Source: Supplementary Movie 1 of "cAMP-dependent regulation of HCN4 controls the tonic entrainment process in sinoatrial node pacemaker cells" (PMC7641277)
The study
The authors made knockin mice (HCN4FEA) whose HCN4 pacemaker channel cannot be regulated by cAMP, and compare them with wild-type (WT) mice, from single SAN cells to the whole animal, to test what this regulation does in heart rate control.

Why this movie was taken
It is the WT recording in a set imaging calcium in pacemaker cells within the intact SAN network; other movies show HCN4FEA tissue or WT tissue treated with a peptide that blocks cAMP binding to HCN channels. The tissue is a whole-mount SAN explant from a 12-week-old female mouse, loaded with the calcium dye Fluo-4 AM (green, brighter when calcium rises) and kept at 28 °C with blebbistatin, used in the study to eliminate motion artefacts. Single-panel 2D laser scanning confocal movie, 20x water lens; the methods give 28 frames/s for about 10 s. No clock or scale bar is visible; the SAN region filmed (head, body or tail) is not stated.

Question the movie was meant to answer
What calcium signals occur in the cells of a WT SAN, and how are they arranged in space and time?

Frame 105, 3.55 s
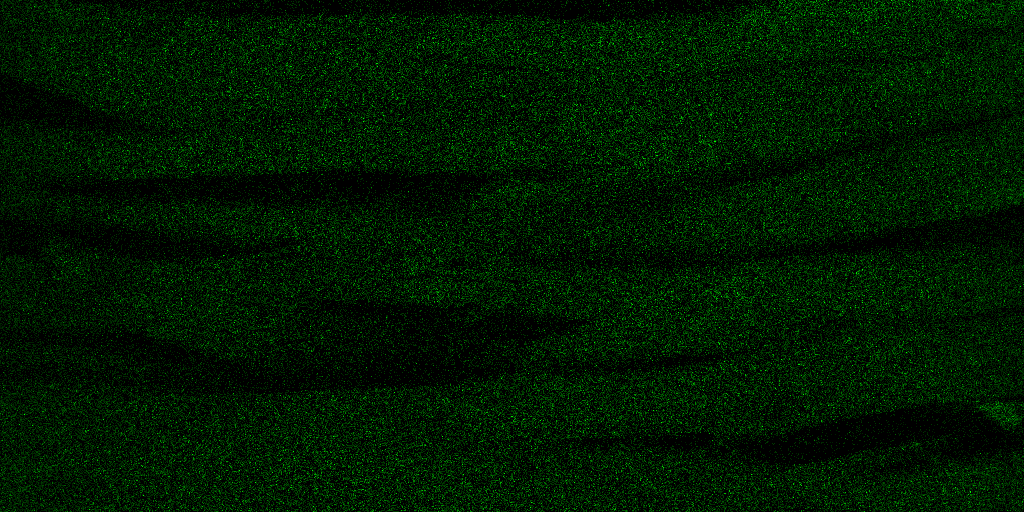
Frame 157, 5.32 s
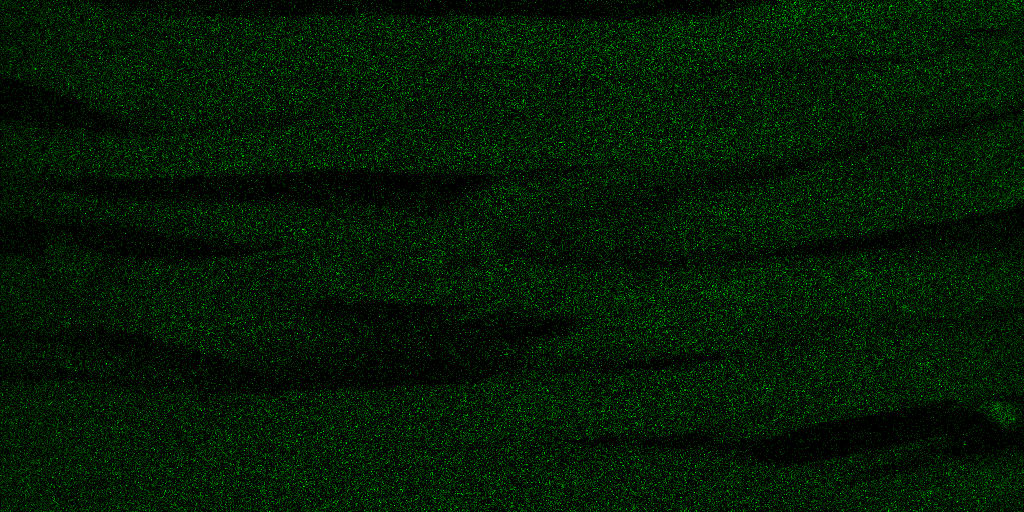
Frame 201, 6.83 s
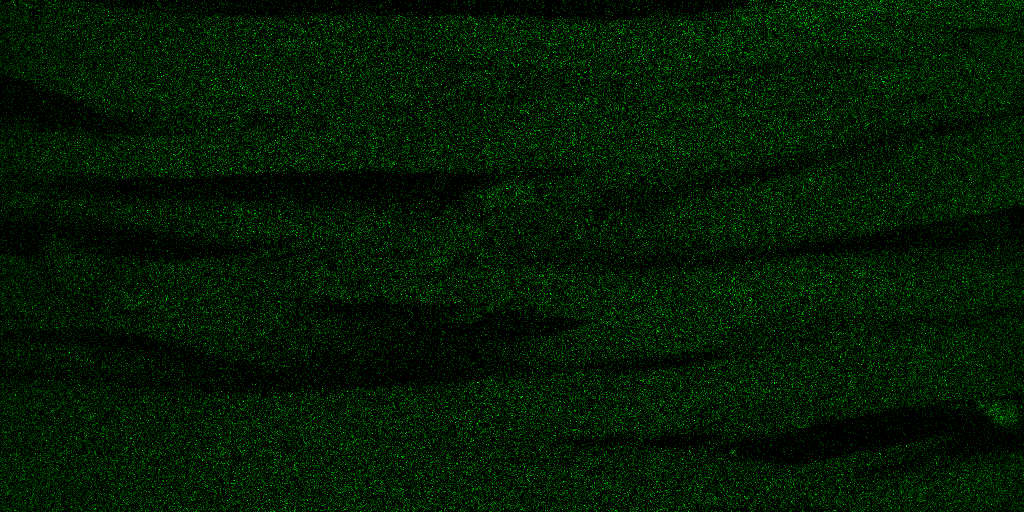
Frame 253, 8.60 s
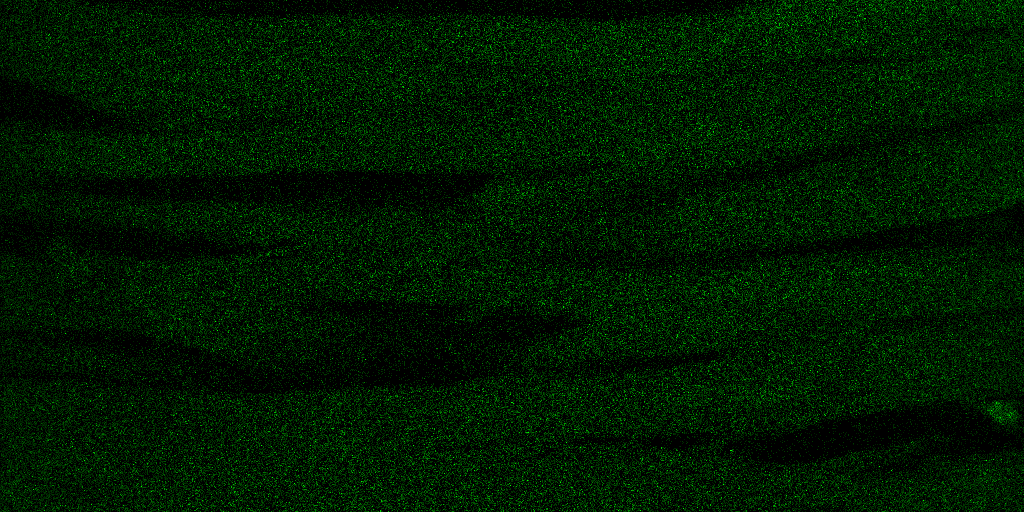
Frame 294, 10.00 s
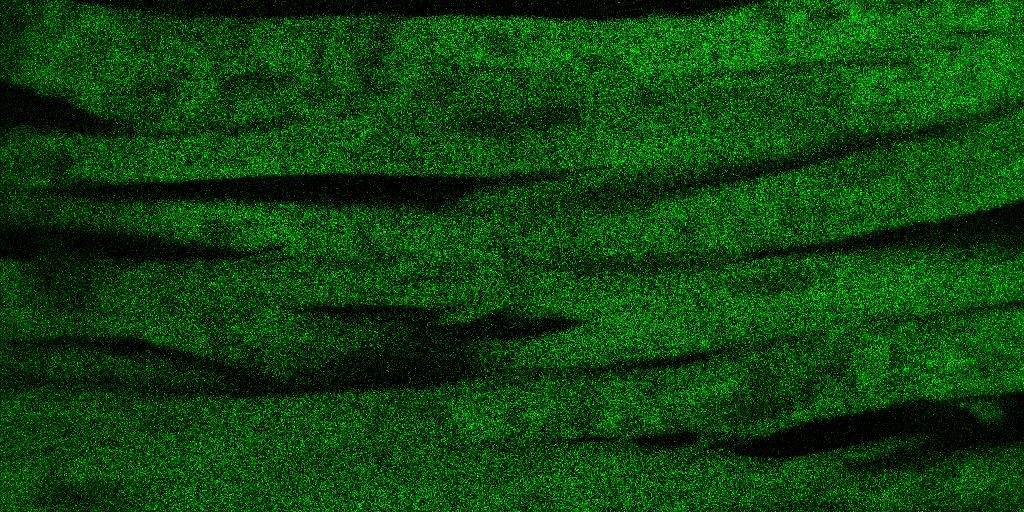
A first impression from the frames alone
Rare late-diastolic local calcium releases cluster in one part of one strand and in about 2.3 s of a 10 s recording. Seen: three small round spots brighten while surrounding cells are at rest. Two precede the shared beat by one frame. The 7.13 s spot fades before the beat about 70 ms later. At 4.88 and 7.13 s the site then rises less than its surroundings. No other convincing events were found elsewhere, or in the first 4.8 s and last 2.8 s. Known: ryanodine receptors can open late in diastole in isolated pacemaker cells and drive inward exchanger current. Inference: one cell or a few neighbours may have a more loaded or leakier store and release in bouts while the network keeps its rate. The blunted following rise would be a local refractory footprint, visible even though the beat timing does not change. Three events are too few to establish clustering.

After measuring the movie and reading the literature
Early calcium sparks may briefly dent next beat
In one recording of healthy mouse pacemaker tissue, rare tiny calcium releases occurred between beats in several places and throughout the recording, not in one burst, and 3 of 7 that could be tested left a small spot that responded less at the very start of the next beat.

Pacemaker cells can release calcium from internal stores before the beat. The first reader saw three such spots in one strand of wild-type sinoatrial tissue and suggested a bout in a leaky patch, followed by a locally weaker beat.

What could not be tested comes first. There is one baseline wild-type movie, no ryanodine and no fast line scan, so the cause is inference.

The spots are real. A phase-corrected detector ranks exactly those three first (z 7.8-8.1), while a pixel-shuffled copy gives nothing above 6.03 with the same kind of detector. Each lasts one frame and roughly doubles local brightness.

The bout is not supported. Five of the eight strongest events lie elsewhere, four in lower strands, spread from 0.5 to 9.7 s. Time clustering gives p 0.24 and 0.87, and a single patch p 0.24 and 0.17. Sites do pair within 50 px more than chance (p about 0.004, weaker at a lower threshold). Ten of twelve events are late in diastole against 42% of the time; injected test spots show only slightly better late detection at realistic brightness, more at faint brightness.

The weaker beat is partly supported. I compared the first frame of the following beat with other beats of the same site caught at the same scan phase. Frames 144 and 210 gave the lowest of 39 values; frame 174 was ordinary. Over all seven testable events, 3 of 7 fall below z -2 and the mean is -1.8. However, two of those three were the reader's choices: the four held-out events give a mean of -0.94, 1 of 4 below -2, p 0.03. Two short-lead events were not clearly blunted, and f188, with only three matched beats, went the other way.

The HCN4FEA movie gives the cleaner test. In early samples, 6 of 19 events within a frame of the beat were blunted, and 0 of 28 with longer lead (p 0.0005). Later samples showed a small deficit regardless of lead (p 0.71), and repeated sites make these p values optimistic.

Seen: a brief deficit at some sites that have just released calcium. Untested: whether ryanodine receptor refractoriness or store depletion causes it.

The paper says localised activity was rare in WT and counts such cells (Fig. 6c). The nearest work images the same releases in mouse SAN tissue; release-site refractoriness is known in ventricular cells. Only the footprint in the next beat is left as new: a modest case of known physiology.

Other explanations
1. Photon noise: rejected for the main events (null maximum 6.0; no negative peaks). 0.03.
2. Early local start of the global beat cut by the raster: f210 and f164 fade before the beat (67 and 95 ms lead). For f144, f174, f270 and f25 the beat is in the next frame, so this is not fully excluded; but f144 and f270 are then dim, not bright. 0.1.
3. Ordinary patchiness of the first beat frame plus selection: random sites reach z<-3.4 in 0.5% of beats, but held-out WT events show 1 of 4. 0.2 for WT; less for HCN4FEA early samples.
4. Strand movement or focus: edges move in systole; same-site phase-matched control removes the repeated part. 0.05.
5. Clipping at 255: 0.24% of pixels, also present in matched beats. 0.02.
6. One leaky cell in a bout: time scan p 0.24-0.87, single-patch p 0.17-0.24. 0.1.
7. Late bunching as detection bias: recall is only slightly higher late at amplitude 1.0 (0.93 vs 0.79) but double at 0.6 (0.14 vs 0.07); the measured main spots have ratios near 1.8-2.3. Partial contribution likely, full explanation about 0.15.
8. A site that differs lastingly, not a just-fired one: own-site comparison argues against this in WT; the lead-independent deficit in later HCN4FEA samples remains unexplained.

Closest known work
Nearest: PMC13174630 (passages opened, preprint): intact mouse SAN tissue imaged by camera and confocal, with small fast local releases inside cells as one kind of 'Ca noise'. Same event and tissue; I saw no test of the next beat at the release site. What is left as new is only that footprint, seen in 3 of 7 WT events.
PMC5796647 (passages opened): ventricular release sites are refractory after a release; same principle, isolated ventricular cells, late sparks after the evoked transient, not before it.
PMC3695077 (passages opened): isolated sinoatrial cells, mean 13.2 local releases per cycle, about half early; our events are far rarer and mostly late.
PMC5612473 (passages opened): local releases at preferred sites, not every site each cycle, late ones merging into the transient; isolated cells.
PMC3836769 (passages opened): sparks at fixed locations in NCX1-knockout SAN cells; no beats to test against.
PMC7641277 (source, passages and Fig. 6 opened): rare WT localised activity, counted.
PMC4290493 (abstract only): differing local transients in neighbouring myocytes of intact mouse heart.

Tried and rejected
Clustering in time and in one patch: not supported. Confinement to one strand: rejected. f103 and f132: residual relaxation. Candidates near z 5 not separable from noise. Held-out test of blunting: weaker than the full set (1 of 4). Lead dependence in later-sampled HCN4FEA beats: absent (p 0.71). Failed runs: a check (no output, redone as 14), a check (error, redone as 22), injection in a check (no output, redone in 40). Movie 2 z>8 density 3.2 against 0.24 per million mask-pixel row-frames in Movie 1, only roughly comparable because rhythm and brightness differ. Movie 3 rate invalid. Cycle-length change after events: none seen.

